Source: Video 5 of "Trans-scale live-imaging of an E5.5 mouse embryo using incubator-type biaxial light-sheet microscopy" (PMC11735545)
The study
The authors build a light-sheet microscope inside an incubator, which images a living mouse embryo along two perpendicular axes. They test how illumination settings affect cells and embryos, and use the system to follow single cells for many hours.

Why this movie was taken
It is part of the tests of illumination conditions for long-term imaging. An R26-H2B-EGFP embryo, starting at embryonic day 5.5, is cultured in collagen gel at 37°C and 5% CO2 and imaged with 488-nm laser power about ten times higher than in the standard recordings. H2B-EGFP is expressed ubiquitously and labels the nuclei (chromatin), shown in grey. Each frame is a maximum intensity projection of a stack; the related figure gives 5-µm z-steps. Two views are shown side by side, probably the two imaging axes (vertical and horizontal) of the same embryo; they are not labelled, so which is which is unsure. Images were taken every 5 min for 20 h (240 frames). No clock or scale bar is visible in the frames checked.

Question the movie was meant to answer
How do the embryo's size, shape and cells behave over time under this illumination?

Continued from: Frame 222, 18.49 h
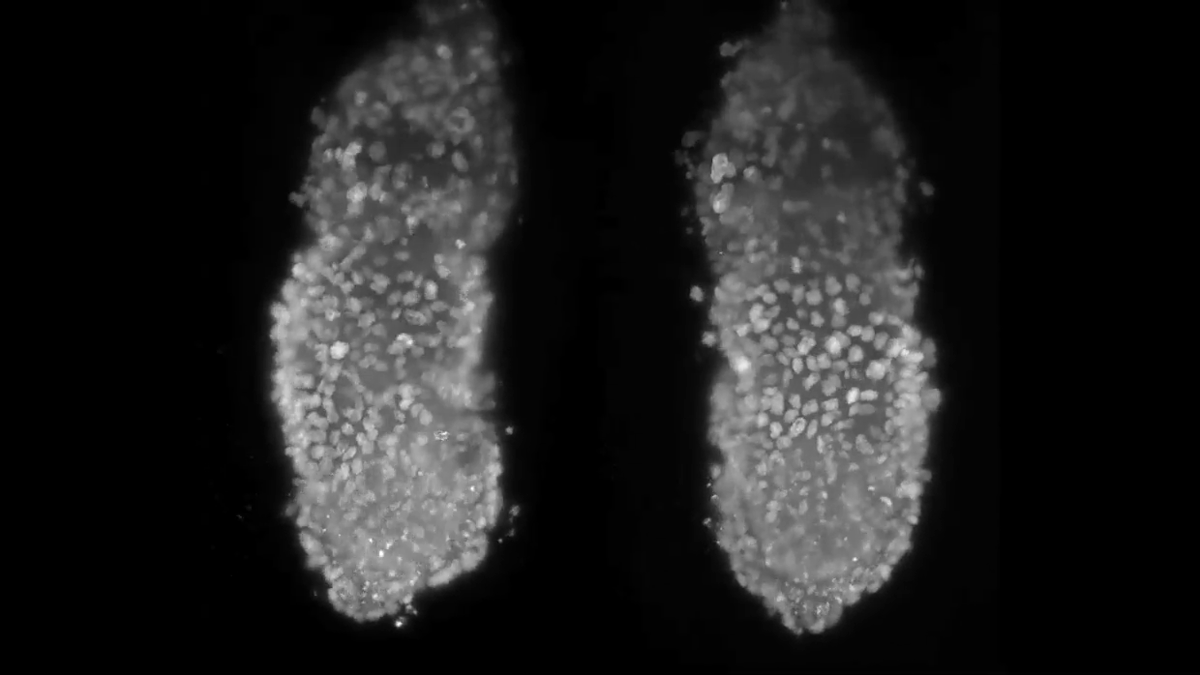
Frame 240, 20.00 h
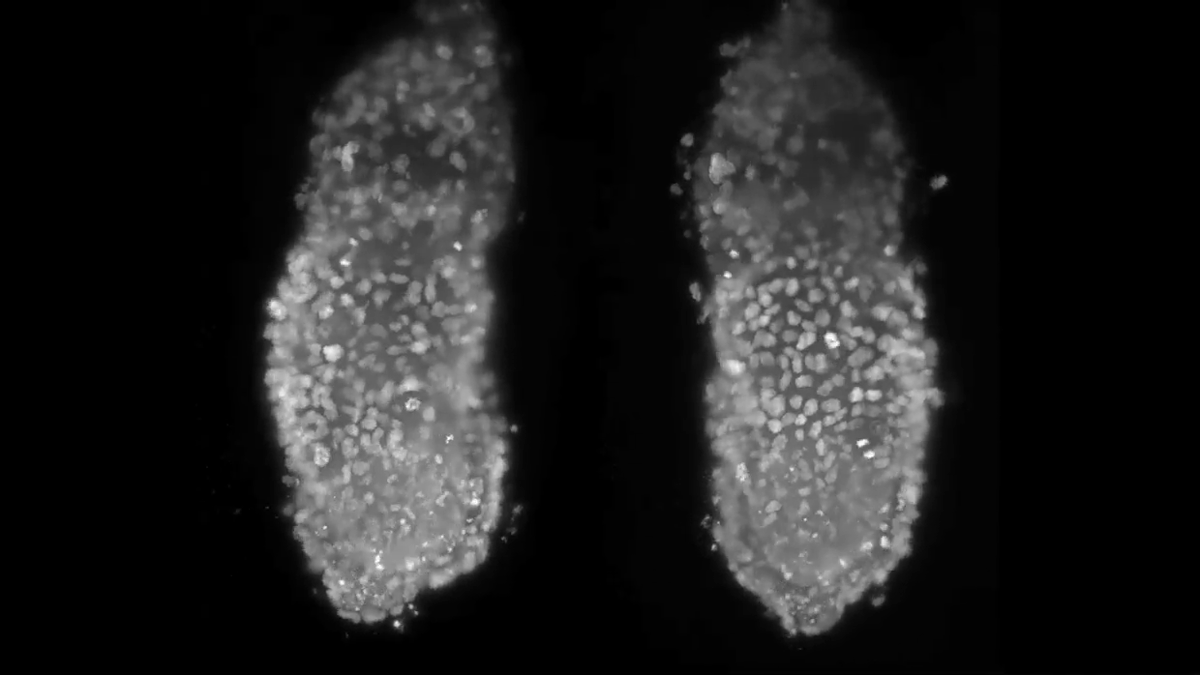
The visceral endoderm is still completing divisions, but it remains separated from the epiblast. Over the extraembryonic region, single condensed figures at 18.7 h become separated bright pairs by 19.0 h, which fits anaphase, and another figure near the epiblast border does the same at about 19.2–19.5 h. A rounded nucleus-free patch near the epiblast border shrinks and is filled by neighbouring nuclei by about 19.5 h, so it was reversible.

The lateral pocket fades in projection by 19.75 h, yet sections of the same embryo (Video 6) show its cleft still open and dark at 20 h, so overlying nuclei are hiding it rather than the layers rejoining. Bright fragments increase again over the cup at 19.0–19.5 h, some on the epiblast side of the cleft, and then begin to dwindle. Epiblast cells are probably still dying.

The distal nub hardly changes and stays filled with fragments, and a cell beside the ectoplacental cone detaches. After 20 h the embryo still has an epiblast layer inside a continuous endoderm that divides, but it has grown little: its outline is about a quarter larger than at the start, whereas the standard-power embryo (Video 3) roughly doubles in 15 h. This supports light damage, although one embryo of each kind cannot exclude differences in culture or starting health.

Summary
The egg cylinder is a fast-dividing epiblast cup around an open cavity, with extraembryonic ectoderm above, both covered by visceral endoderm. It lengthened by about 11% in 2 h, then shortened until about 6–10 h. From about 0.9 h chromatin fragments appeared, and optical sections of the same embryo (Video 6) show the cavity closing by 2 h and packed with debris by 3–4.5 h, while the extraembryonic ectoderm lost its order. This fits widespread death with dying cells released inward. From 6.5–7 h the surviving epiblast lined up again as a layer around the debris, which stayed abundant until about 11 h, then thinned. From 4.8 h visceral endoderm cells condensed and divided, first distally, then over the extraembryonic region until about 11.4 h; splitting plates at 8.2–8.45 h confirm mitosis. From about 11.5 h a cleft opened between endoderm and epiblast on one flank and remained at 20 h. Debris trapped under the distal endoderm probably pushed out a nub by 17 h.

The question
The movie shows an embryo that survives 20 h but is damaged and grows poorly. Its outline enlarges by about a quarter, whereas the standard-power embryo (Video 3) roughly doubles in 15 h. Below the waist it gains about 15% in length, with the last advance confined largely to the debris-filled nub; the extraembryonic part widens by about a third (0.00 and 20.00 h). Its smooth cup becomes an asymmetric wedge with a nub (15.98 and 20.00 h). Inner layers suffer first: the epiblast cavity collapses and fills with fragments by 3.60 h, while endoderm nuclei mostly stay intact and divide (8.45 and 20.00 h). The standard-power embryo keeps its cavity and forms no debris core (Video 4), and normal E5.0–5.5 embryos do not concentrate dying cells at the cavity (PMC3991392). Light damage is therefore the probable cause, with the limit that one embryo is compared with one.

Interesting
1. Endoderm division spread from distal to proximal between about 5 and 11 h. Coordinated division is known in normal embryonic visceral endoderm around E5.5 (PMC6553843), so this may be normal timing or release from a shared arrest. Confidence is high for mitosis, low for the cause of the order. Test by tracking nuclei in 3D with a cell-cycle reporter, at both powers.

2. The epiblast rebuilt a layer around its own debris within about 4 h of losing its cavity. Survivors may repolarise from the basement membrane. Confidence is high that a layer returned in the sections, low for the mechanism. Test with laminin, apical-polarity and membrane reporters, and by blocking integrin.

3. Debris and a cleft accumulated between epiblast and endoderm, and the nub formed where debris was trapped. Dying cells may leave basally as well as into the lumen, weakening adhesion. Confidence is high for the location, moderate that debris pushes out the nub, low for the route. Test with a caspase reporter, layer-specific membrane labels, extracellular dye and phagocytosis inhibitors.

